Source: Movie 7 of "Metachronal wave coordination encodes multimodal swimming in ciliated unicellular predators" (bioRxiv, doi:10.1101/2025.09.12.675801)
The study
The authors film freely swimming Didinium, a nearly spherical single-celled predator with two circumferential bands of cilia (anterior and medial), at high speed. They measure metachronal waves (travelling waves formed when neighbouring cilia beat with a phase difference) and compare them with cell motion and a hydrodynamic model.

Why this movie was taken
It is part of the analysis of ciliary coordination around the medial band. The cell is unlabelled and no treatment is stated. Cells spinning in place against the coverslip show the whole band in about one plane, as a ring of cilia around the cell outline. Single panel, DIC (transmitted light, grey), 20x objective, 1000 fps. The frames were registered to cancel the cell's spin, so rotation of the body is removed. The printed clock runs from 0.000 to 0.500 'msec'; 501 frames at 1000 fps suggest it really means seconds (about 0.5 s in all). Many frames are near duplicates. Scale bar 20 µm.

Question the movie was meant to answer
How is ciliary beating coordinated around the circumference of the medial band, and how does this behave over time?

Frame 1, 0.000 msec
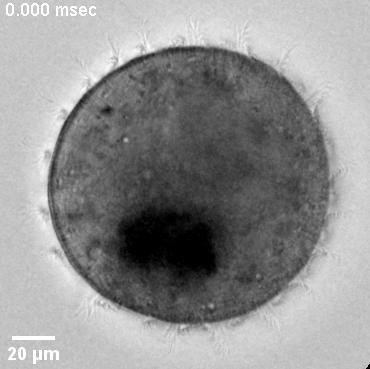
This is one Didinium nasutum viewed roughly along its swimming axis, so the medial ciliary band rings a cell body about 130 µm across. In ciliates generally, each cilium is a 9+2 axoneme bent by dynein motors, with a fast, extended power stroke and a slower, curled recovery stroke that stays near the surface. Didinium's bands are built of short ciliary rows (pectinelles) anchored by basal bodies in the stiff cortex. Their beating drives water past the cell, giving forward swimming and spin. A constant phase lag between neighbours, probably set by hydrodynamic coupling together with the cortical arrangement, would turn individual beats into a metachronal wave. The movie asks whether such a wave runs around the whole closed band, and whether it stays steady.

The band already looks phase-organised: extended, splayed groups of cilia recur every 15–25 µm along much of the margin, separated by stretches where cilia lie low or are hard to see. These crests are probably groups caught at similar beat phases, although one frame cannot separate them from fixed tufts or give a direction of travel. They are clearer on some arcs than others, perhaps because the cell is slightly tilted. The cortex is smooth and round, and the dense internal mass is probably a food vacuole, though a nuclear contribution cannot be excluded.

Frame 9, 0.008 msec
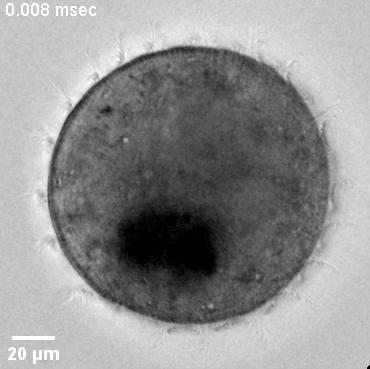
The medial band carries a travelling metachronal wave. Nearly every crest I can follow has shifted the same way round the cell, clockwise in this view, while granules and the dense mass inside the cell stay put. With spin already cancelled, the crests are moving over the cortex, which rules out the fixed tufts I left open earlier. Basal bodies do not migrate at this speed: each cilium stays anchored, and extension passes to its neighbour as that neighbour reaches the same beat phase.

The advance is gradual, roughly 3.5–6 µm in about 8 ms (reading the clock as seconds), or some 0.4–0.7 mm/s. That is about a quarter of the crest spacing, suggesting a beat near 31–32 Hz if the wave is steady. Crests keep their order, as expected if dynein-driven beats are phase-locked, probably through fluid and cortical coupling. Crests on the less distinct arcs are fainter but move the same way. The power-stroke direction is unresolved, so the type of metachrony remains open.

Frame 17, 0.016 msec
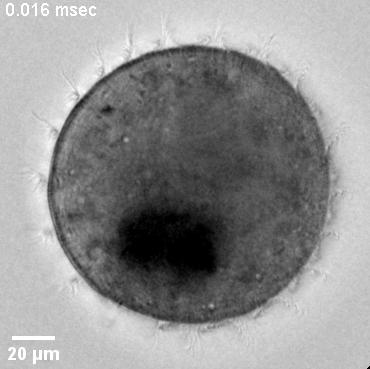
The medial band keeps its phase order. The metachronal wave runs on in the same clockwise sense at a similar pace, so cilia are still entering the same beat phase one after another. On the best-resolved arc, five successive crests keep their order and roughly 14–18 µm spacing while each advances about 4 µm in 8 ms. The progress is gradual, with no reversal or stall, and fits a beat near 31–32 Hz. Crests across the cell also move clockwise, and followed right round the margin they make about 20 waves, with only the stretch nearest the dense mass too faint to read well. The beat is therefore coordinated round essentially the whole band, far beyond one local patch.

Crest form still changes along the way. As one crest moves up onto the clearer arc, its cilia show as longer, straighter filaments, probably because different pectinelles are reaching extension, though tilt out of focus could contribute. Cilia lean clockwise on that arc but the other way on the opposite side, so the power-stroke direction remains unresolved.

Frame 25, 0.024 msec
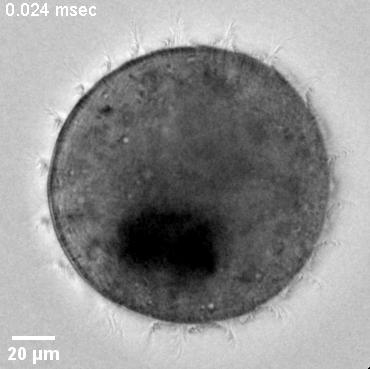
The medial band keeps its single clockwise metachronal wave, still with no stall or reversal. Crests are advancing on the side of the cell nearest the dense mass as well: extended groups there have each moved about 5–6 µm in 8 ms.

The wave is not uniform. On the clearest arc, crests sit about 14–17 µm apart and move roughly 4 µm, whereas farther back along the wave's path they sit 20–25 µm apart and move about 5 µm. Longer wavelength with faster travel is what neighbouring cilia would show if they shared one beat frequency but differed in phase lag, perhaps through local row spacing or flow near the glass.

On that clear arc, the long filaments are fainter than 8 ms ago and the crests look more compact and hooked. These cilia may be curling into recovery or sweeping out of the focal plane, since a stroke that drives forward swimming must have an axial component.

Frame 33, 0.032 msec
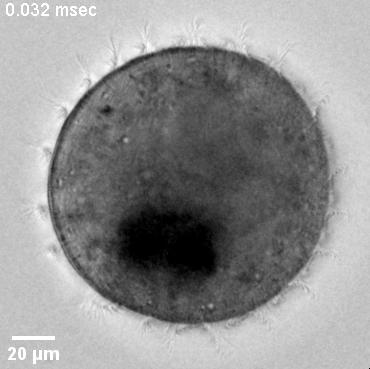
The medial band keeps propagating its clockwise wave without a stall or reversal. On the clear arc, crests again advance about 4 µm in 8 ms and keep their order. Summed over 32 ms, these steps come to roughly one crest spacing, so a cilium anchored there has probably completed about one beat, at about 31–32 Hz. Crests on the opposite margin also advance, though less distinctly.

Several successive crests on the clear arc, and farther back along the wave's path, regain long, fine filaments together, most pointing outward or leaning clockwise. This weakens my earlier suggestion that their fading was curling into recovery: in a steady wave a crest marks one beat phase, so its shape should travel with it. A wobble of the whole cell is also a poor fit, because granules under the adjacent cortex stay equally sharp throughout. More likely, the wave shows best when a crest coincides with a discrete pectinelle, or the fine tips simply lie near the limit of contrast.

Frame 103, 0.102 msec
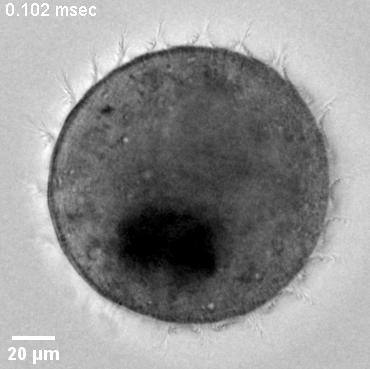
The medial band is still running the same clockwise wave about two beats later, so its coordination is a sustained state over this interval. On the clear arc, each crest takes roughly 30 ms to move into the place held by the one ahead. Cilia there therefore beat at about 32–33 Hz. Crests remain about 16–18 µm apart on this arc and about 23 µm farther back, so the regional difference in phase lag persists too, probably reflecting local ciliary spacing or flow near the glass.

Long filaments remain visible on the clear arc through a whole cycle, which weakens my idea that crests show best only at discrete pectinelles. Meanwhile, crests beside the dense mass have blurred and some on the opposite margin have sharpened. This is more likely a slight tilt of the cell than local loss of beating, because the wave runs clockwise at about 31 Hz on either side of the blurred stretch and crests on its two sides keep a nearly fixed phase relation. The ring still holds about 20 waves.

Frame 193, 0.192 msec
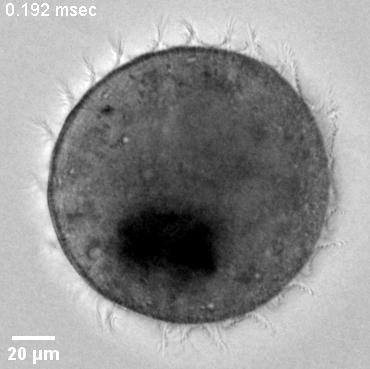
The medial band still runs its clockwise wave about three beats later, but one region has begun to lag. Over the latest 32 ms, crests on the clear arc move steadily clockwise until each reaches roughly the place of the one ahead, so these cilia still beat at 31–33 Hz. Just ahead in the direction of travel, successive crests now take about 36–42 ms instead of 31–33 ms, so the local beat has slowed to about 24–27 Hz.

At the entrance to this slower region, extended groups now sit about 13–18 µm apart instead of about 19–22 µm, and the stretch from the clear arc through it holds roughly one more crest. Waves are therefore arriving faster than they leave and are crowding, which raises the phase lag between neighbouring cilia. That suggests loose phase-locking that tolerates a local difference in beat frequency. Beyond the slow patch, cilia lie low along the cortex and leave a long gap before the next crest, while the far flank still carries its clockwise wave at about 29–30 Hz.

Beside the dense mass, some crests that had blurred are sharp again, supporting tilt there. Nearest the mass the wave also travels more slowly than before, but that stretch is faint.

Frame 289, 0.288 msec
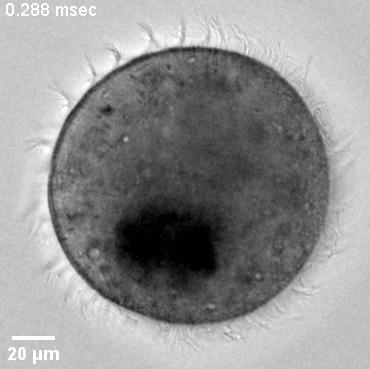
The medial band keeps its clockwise wave on the clear arc, but over most of the rest of the ring the wave has nearly stopped. About three beats on, crests on the clear arc take roughly 31–35 ms to reach the place of the one ahead, so these cilia beat near 30 Hz, mostly 14–19 µm apart.

Elsewhere the slowing seen just ahead of the arc has deepened, to one crest every 45–50 ms, and spread. From about 0.25 s, over roughly two thirds of the circumference, crests travel at less than half their earlier speed and in places hardly move. Just ahead of the arc they crowd to about 11–13 µm, stand almost still, then dissolve into a fringe of fine, closely set, extended filaments; similar fringes appear beside the dense mass and on the far flank. There is no sustained run of waves the other way, so this is a pause in coordinated beating and not a reversal.

Long filaments become more prominent on opposite sides of the cell together, which a simple tilt would not do. The granule pattern inside the cell also changes only gradually until about 0.28 s, after the beat has slowed. Many cilia have therefore probably slowed or paused while extended, although a small focal shift may add to the effect.

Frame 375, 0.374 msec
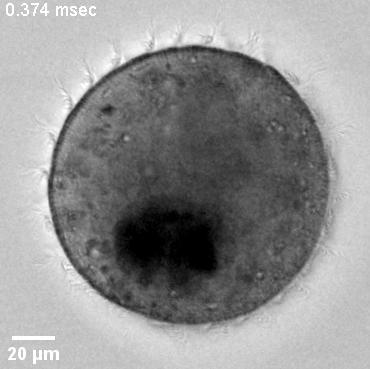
The medial band has restarted its wave around most of the ring. On the clear arc, crests run clockwise throughout, and over the latest 32 ms each again advances until it nearly reaches the place of the one ahead, so cilia there beat near 31–32 Hz. Ordered clockwise crests return on the stretches flanking that arc by about 0.30–0.32 s, and on the far flank by about 0.34 s. Everywhere the beat briefly exceeds its starting rate, at about 33–37 Hz, before easing back. The pause was therefore reversible within two or three beats, and the cilia rejoin the same direction of travel.

Spacing has changed. Just behind the clear arc, crests sit about 17–19 µm apart against the 20–25 µm seen early on, so the phase lag there is larger and the wavelength more even. Separate groups replace the continuous fringe ahead of the arc and compact crests reappear beside the dense mass.

The cell has also tilted: small vesicles near the opposite cortex have sharpened while cilia past the dense mass have nearly vanished. This shift is largest at about 0.32–0.36 s, after the wave had stalled and while it was recovering. It therefore cannot have caused the stall, and may be a result of uneven thrust.

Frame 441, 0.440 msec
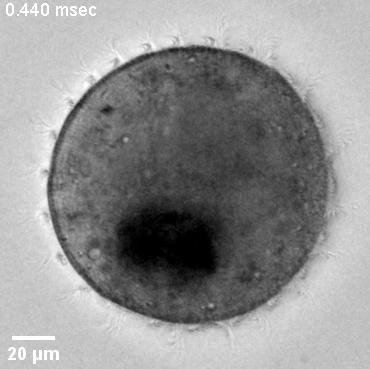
The medial band has run about two more beats with its clockwise wave intact. Over the latest 32 ms, crests on the clear arc advance steadily until each roughly takes the place of the one ahead, so these cilia still beat near 30–31 Hz. Their spacing of about 14–18 µm, widening to about 18–21 µm farther back, is close to that at 0.374. Beat frequency and phase lag there have therefore changed little.

Past the dense mass, cilia that had nearly vanished now show as long filaments and separated groups, while vesicles near the opposite cortex have blurred. Here the exchange favours the cell tilting back over cilia that stopped and restarted. The far flank looks faint and irregular in any one view, but followed through time its crests run clockwise at about 32 Hz. The wave can now be traced round the whole margin, about 22 crests in all, with the two sides of the faint stretch near the dense mass holding a fixed phase. The band has regained ring-wide order.

Just ahead of the clear arc, several crests are now compact and hooked, possibly because their tips sweep out of focus.

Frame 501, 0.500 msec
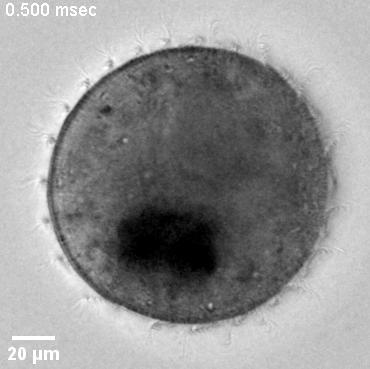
The medial band ends the recording with its clockwise metachronal wave still running, after about 16 beats on the clear arc. Over the latest 32 ms, crests there again advance steadily to roughly the place of the one ahead. Compared with 0.440, they sit about a fifth of a wavelength short of two full steps, so these cilia beat at about 30 Hz, little changed.

About a dozen crests form a clear ordered train over roughly 40% of the circumference, 13–17 µm apart on the clear arc and 18–20 µm farther back. The rest of the margin is fainter, but its crests also run clockwise at about 29–32 Hz, so the ring carries about 22 waves. A nearly common frequency with variable spacing suggests that coupling sustains a common rhythm while local phase lag can adjust, probably through fluid flow and cortical spacing.

Beside the dense mass, long filaments have faded together with a nearby vesicle, again favouring tilt or focal shift over stopped beating. The far flank shows curved filaments whose crests are hard to pick out at any one instant. A single wave round the ring is nevertheless supported, with the stretch nearest the dense mass the least certain.

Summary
Dynein-driven cilia anchored in the stiff cortex beat with a phase lag between neighbours, so extension passes around the medial band as a clockwise metachronal wave. Reading the clock as seconds, cilia all round the ring first beat at about 31–32 Hz, with roughly 20 waves around the circumference, 14–25 µm apart.

Just ahead of the clear arc, crests arrive every 31–34 ms until about 0.11 s. They then take about 39, 42 and 47 ms, so the local beat slows to near 21 Hz by 0.24 s. Waves crowd behind this slow patch, and slowing spreads. From about 0.25 to 0.30 s the wave nearly stops over roughly two thirds of the ring, where cilia form a fringe of extended filaments. The clear arc keeps running, slowed only to about 28–30 Hz. Ordered crests return beside it by about 0.30–0.32 s and on the far flank by about 0.34 s, briefly at 33–37 Hz. By 0.40 s the whole ring runs clockwise again near 30–32 Hz, now with about 22 waves.

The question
Medial-band cilia are coordinated by one clockwise travelling wave that closes around the ring. Crests can be followed on every arc before about 0.1 s and after 0.4 s, and the two sides of the faint stretch nearest the dense mass hold a nearly fixed phase. Wavelength varies around the ring while frequency is nearly common. Over time, coordination is robust but interruptible: the band slows, loses phase order over most of its length and recovers within about two or three beats, without reversing direction. The frames at 0.192, 0.288 and 0.374 s show crowding, stall and recovery. Only about a sixth of the ring, the clear arc, kept its wave throughout. Power-stroke direction is not resolved here, so the type of metachrony is open. If the cell is seen from its posterior end, as described for a companion recording, clockwise travel would be dexioplectic.

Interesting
First, the stall is probably physiological or mechanical, not optical. Beating slows before the granule pattern inside the cell changes steeply, and filaments extend on opposite sides together. Tilt is real but peaks at 0.32–0.36 s, during recovery, so it may result from uneven thrust. In Paramecium, small depolarising stimuli lower beat frequency [PMC8964087] and cilia reverse asynchronously across the cell [PMC9946239]. A brief, weak depolarisation could therefore give a patchy slowing like this one, but nothing here reports voltage or calcium, and contact with the glass is an alternative. I am confident in the slowing, not in its cause. Voltage or calcium recording during such pauses would test it.

Second, the ring goes from about 20 to about 22 waves. Cilia on the clear arc complete nearly 16 cycles while those just ahead complete 13–14, so phase slips must have occurred between them. In Volvox, similar defects arise where groups of flagella slip by a full cycle [PMC4528573]. The change in wave number is moderately secure, because the stretch nearest the dense mass is faint; repeated pauses would show whether each one resets the count.

Third, order returns first beside the arc that never stopped, as if its running wave re-entrained its neighbours. This is tentative, because tilt dims the far flank during recovery. Filming several focal planes, or holding one arc still mechanically, would test it.

